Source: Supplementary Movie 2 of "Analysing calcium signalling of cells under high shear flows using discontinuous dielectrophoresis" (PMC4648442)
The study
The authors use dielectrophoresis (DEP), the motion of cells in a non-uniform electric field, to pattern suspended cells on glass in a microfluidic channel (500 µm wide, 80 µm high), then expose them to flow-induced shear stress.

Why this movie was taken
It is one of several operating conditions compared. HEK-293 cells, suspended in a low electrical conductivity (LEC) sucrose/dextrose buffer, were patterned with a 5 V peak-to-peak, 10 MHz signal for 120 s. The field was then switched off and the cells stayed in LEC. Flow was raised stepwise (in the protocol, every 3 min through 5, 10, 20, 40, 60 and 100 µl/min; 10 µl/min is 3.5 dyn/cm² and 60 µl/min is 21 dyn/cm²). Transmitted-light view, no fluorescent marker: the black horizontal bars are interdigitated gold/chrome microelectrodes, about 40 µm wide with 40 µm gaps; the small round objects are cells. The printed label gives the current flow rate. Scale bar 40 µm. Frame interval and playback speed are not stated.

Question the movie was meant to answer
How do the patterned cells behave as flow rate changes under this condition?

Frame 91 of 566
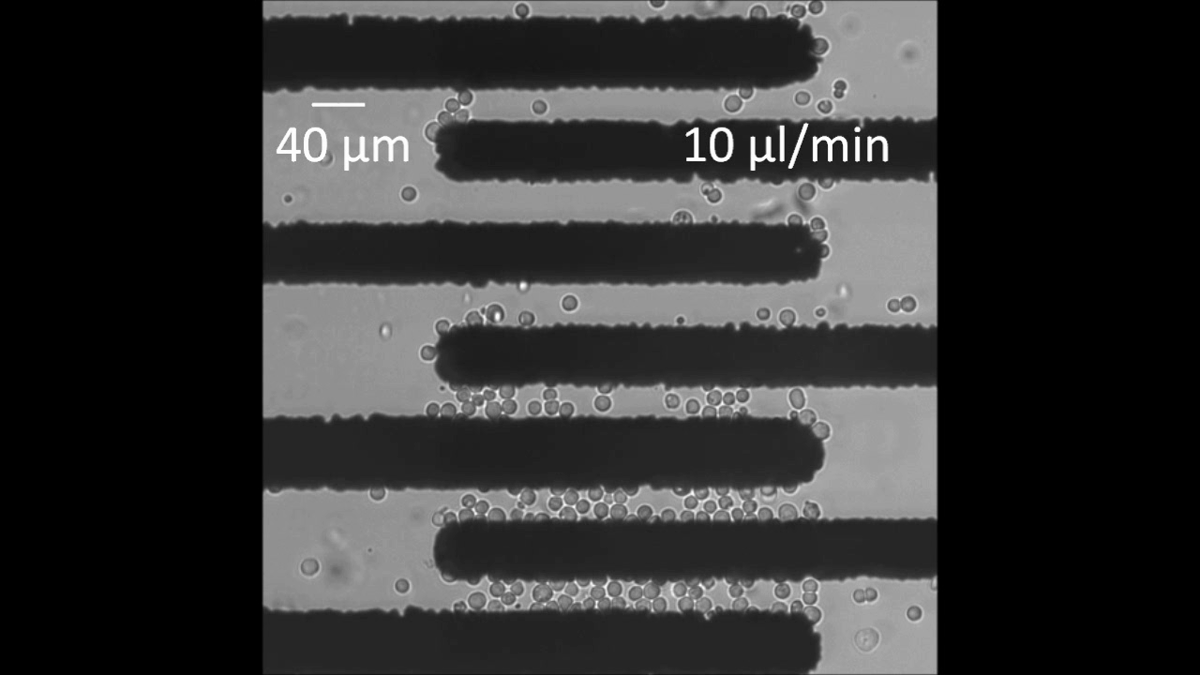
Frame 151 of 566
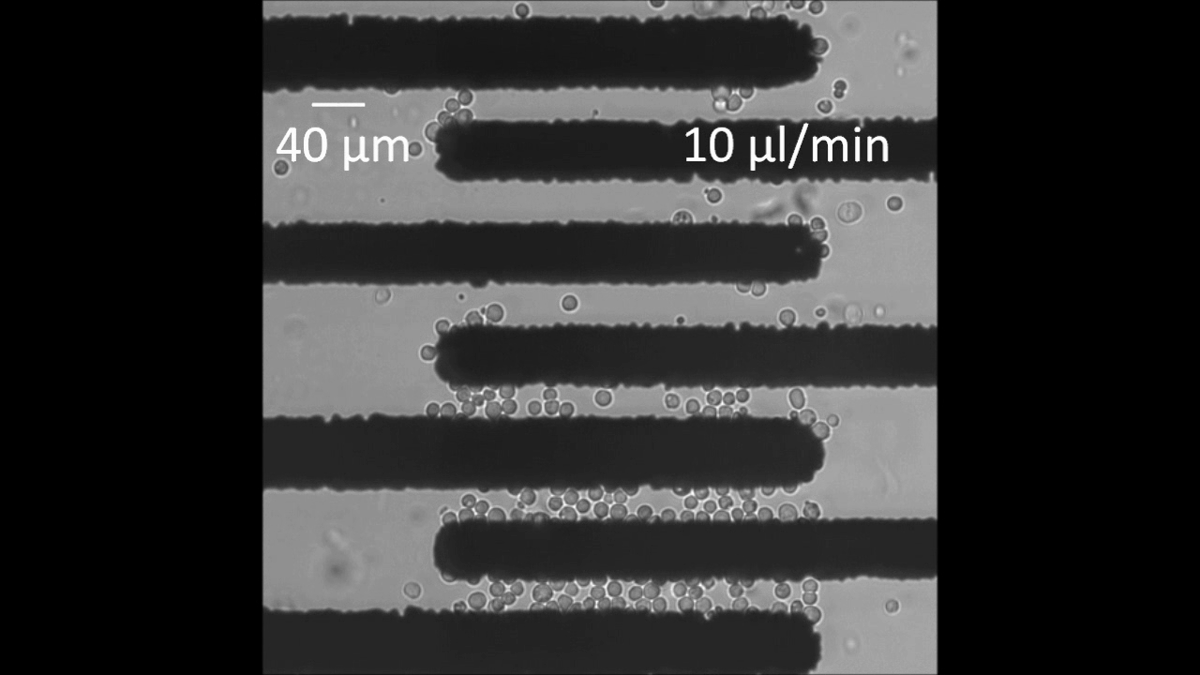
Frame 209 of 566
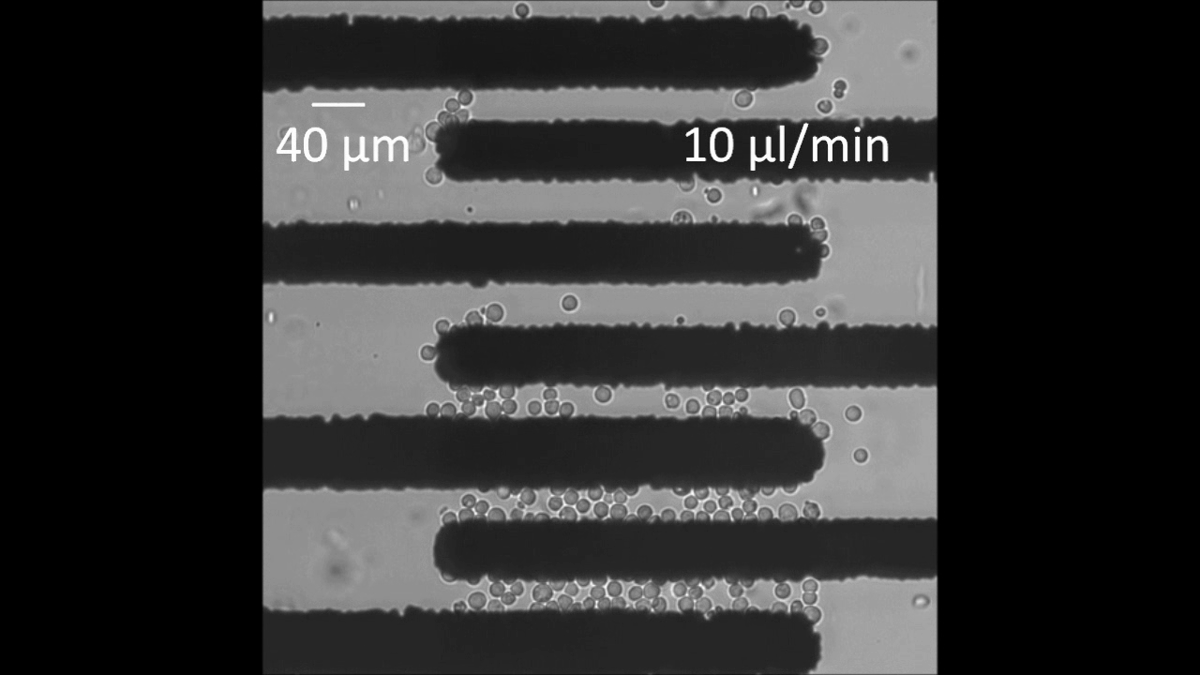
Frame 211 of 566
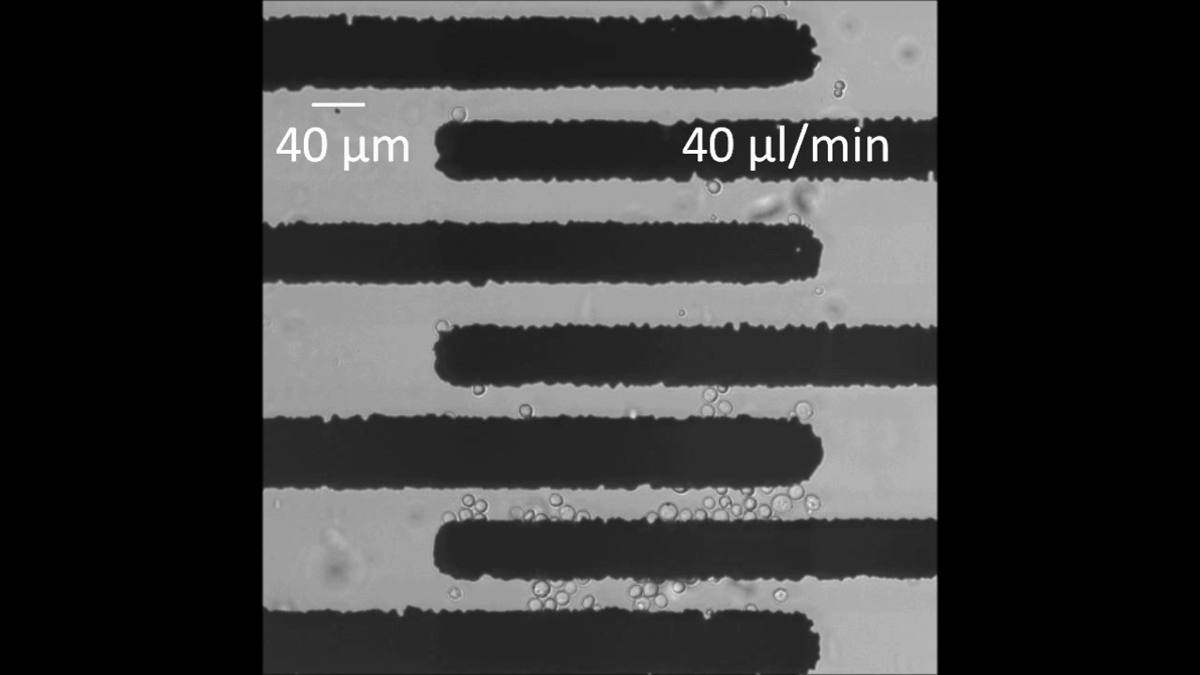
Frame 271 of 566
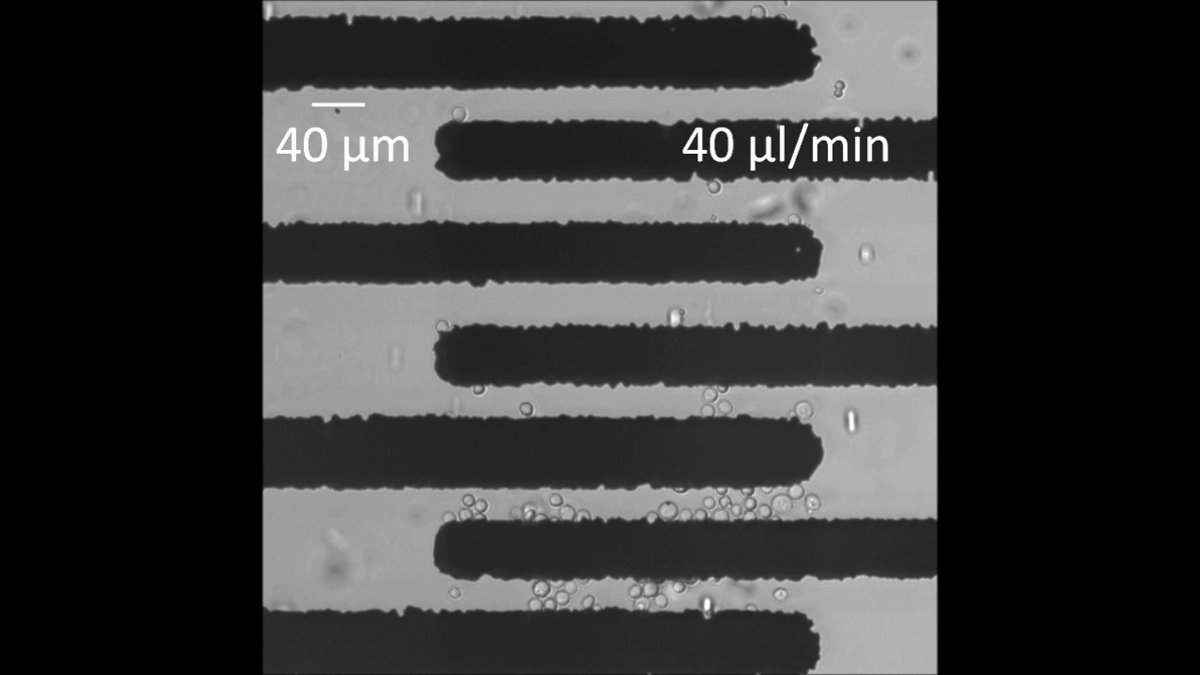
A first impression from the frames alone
Steady drift may act as an internal clock, suggesting each clip lasts only a fraction of a second to about a second. Frames: the pale enlarged cell recurs in frames 91, 118, 145 and 172 at almost equal spacing along the flow, roughly 5 µm per frame when read from the contact sheets. It is hidden by metal in between. A doublet seen in frames 91, 104 and 131 gives a similar value. Established knowledge: 3.5 dyn/cm² in a water-like buffer is a wall shear rate of about 350 per second, so a free cell about 11 µm across near the wall should move at roughly 1–2 mm/s. Inference: if these cells are free, the frame interval is only a few milliseconds and a 120-frame clip covers well under about a second of a 3 min step. Streaks near 200 µm at 60 µl/min also fit mid-channel speeds with an exposure of several milliseconds. The stable populations within clips would then say almost nothing about adhesion over minutes, and all losses falling in cuts would be expected. The alternative is more biological: if frames are at ordinary video rate, these cells move tens of times slower than free flow and must be dragging or rolling on the surface.

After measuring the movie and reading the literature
Drifting cells give no millisecond clock
Loose cells do drift slowly and mostly in step past the electrodes in this one clip, but their motion blur argues against a frame interval of only a few milliseconds; they are probably slowed by the glass or carried by a weaker flow than labelled, though the true timing remains unmeasured.

Frame metadata, beads, focal height and cell rotation could not be tested, so absolute timing and cause remain inference.

The drift is real in this clip. One trio of a pale cell, a single cell and a doublet reappears in the same arrangement beyond one metal bar; later recurrences were not tracked. Thirty-four tracks advance a median of 10 px, about 7.6 um, per distinct image. About one stored frame in three is a repeat, so this matches the reader's 5 um per stored frame. The doublet's speed varies between 7 and 12 px.

Speed changes are shared: 31 of 34 tracks follow the mean of the others (pooled r = 0.61; shuffled 99th percentile 0.30). The effect is strong up to frame 145 (15 of 15 tracks) and weak afterwards (17 of 20, pooled r = 0.29). Doublets and an irregular flake drift at similar speeds. This favours passive carriage over independent rolling, without excluding surface friction. Pump fluctuation is a possible source, untested here.

The millisecond clock assumes free near-wall motion at 1-2 mm/s. Blur argues against it. Length divided by step is about 0.21 even without removing object size, and only 8 of 148 links exceed 0.5. All but eight links come from clip 1. The longest streaks at the 60 ul/min label reach 264 px. Taking 41 mm/s from the paper's simulation, exposure is about 5 ms and the interval at least about 23 ms; size-corrected estimates spread from 28 to 77 ms. A clip would last about 2-6 s. This assumes correct labels and the same camera settings in all clips; no streak could be linked in the 60 ul/min clip. The camera named in Methods and the repeat pattern fit ordinary video rate.

The reader was therefore right about an exposure of several milliseconds and about clips being tiny beside a 3 min step, but probably wrong about the interval. At 20-31 frames/s the cells move 160-245 um/s, below a published free-flow cut-off extrapolated to about 875 um/s.

Friction at the glass and a flow below the label both remain open. Two clips labelled 40 ul/min differ twofold in left-lane shift, and Movie 3 has longer streaks at the 10 ul/min label, though its streak lengths do not rise steadily with flow. Slow HEK-293 drift was seen in one of three HEK-293 movies.

The paper plots retention, not drift speed, so its conclusion is untouched. This is a timing caveat, not a new biological result.

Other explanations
1. First reader: freely moving cells, interval of a few ms, clips under about a second. For: near-wall theory gives 1-2 mm/s at 3.5 dyn/cm2, which turns 7.6 um per image into about 4-8 ms. Against: with about 5 ms exposure, blur should be 0.6 or more of each step, yet 140 of 148 links are at or below 0.5. Both numbers rely on the flow labels, so wrong labels could weaken the conflict. About 10%. Its weaker point, that a clip is a tiny part of a 3 min step, stands on either reading.
2. Rolling on adhesive bonds. For: at 20-31 frames/s cells move about 160-245 um/s, several times below the free speed; 3 of 34 tracks did not follow the others, and shared changes are weak late in the clip. Against: 31 of 34 do follow, and doublets and an irregular flake drift at similar speeds to single cells. Rotation not measured. About 12%.
3. Flow below the label in this clip (part of the preferred account). For: streak length at the 10 ul/min label is 21 px median in Movie 3 against 12 here; clips 2 and 3 of this movie are both labelled 40 but their main left-lane shifts differ twofold, 86 and 172 px. Against: exposure or height may differ between movies; in the right lane clip 2 peaks at 54 px and clip 3 at 170, and the middle region is ambiguous. Clip 2 may be mislabelled, but this is not proved.
4. Slower flow beside the sidewalls. For: the leftmost 60 px are slowest (8.0 px, n = 5); Figs S2 and S3 show such a zone. Against: 11.0 px at the right edge (n = 8) against 9.0 further in (n = 13). A contributor at most.

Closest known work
PMC5663538 (passages opened), nearest: separates rolling from free-flowing cells by instantaneous velocity, cut-offs 125, 250 and 375 um/s at 0.5, 1.0 and 1.5 dyn/cm2. Same: speed relative to shear identifies surface-slowed cells. Different: selectin-coated surfaces and purpose-made high-speed video. Extrapolated by me to 3.5 dyn/cm2 it gives about 875 um/s, so 160-245 um/s would count as slowed, if timing and label are right. Left as new: only an unmeasured slowing of HEK-293 cells on uncoated glass in low-ion buffer.
PMC7231304 (passages opened): syringe-pump flow fluctuates at low rates. Same: possible source of shared speed changes. Different: no cells; I did not confirm which pump the source paper used.
PMC4648442 (source, opened): no drift speed. Goldman near-wall theory: general knowledge, not opened.

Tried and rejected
First shared-speed result (r = 0.71) was inflated by two missing images; without them 0.61, and 0.29 after frame 145. No reliable pump period in the autocorrelation, which still contained those steps. Automatic streak linking failed in clip 4 and gave few links and poor fits in clips 2-3. Displacement correlation was noise in clip 4 and ambiguous mid-field. Streak lengths in Movies 1 and 4 and at high flow are contaminated or cut by metal, and in Movie 3 they do not rise steadily with flow (21, 35, 15, 28, 34 px), so they cannot calibrate flow. Static area falls 26196 / 5975 / 2092 px over clips 1-3 relative to clip 4, but brightness and focus also change after clip 1, so it was not used as a cell count.

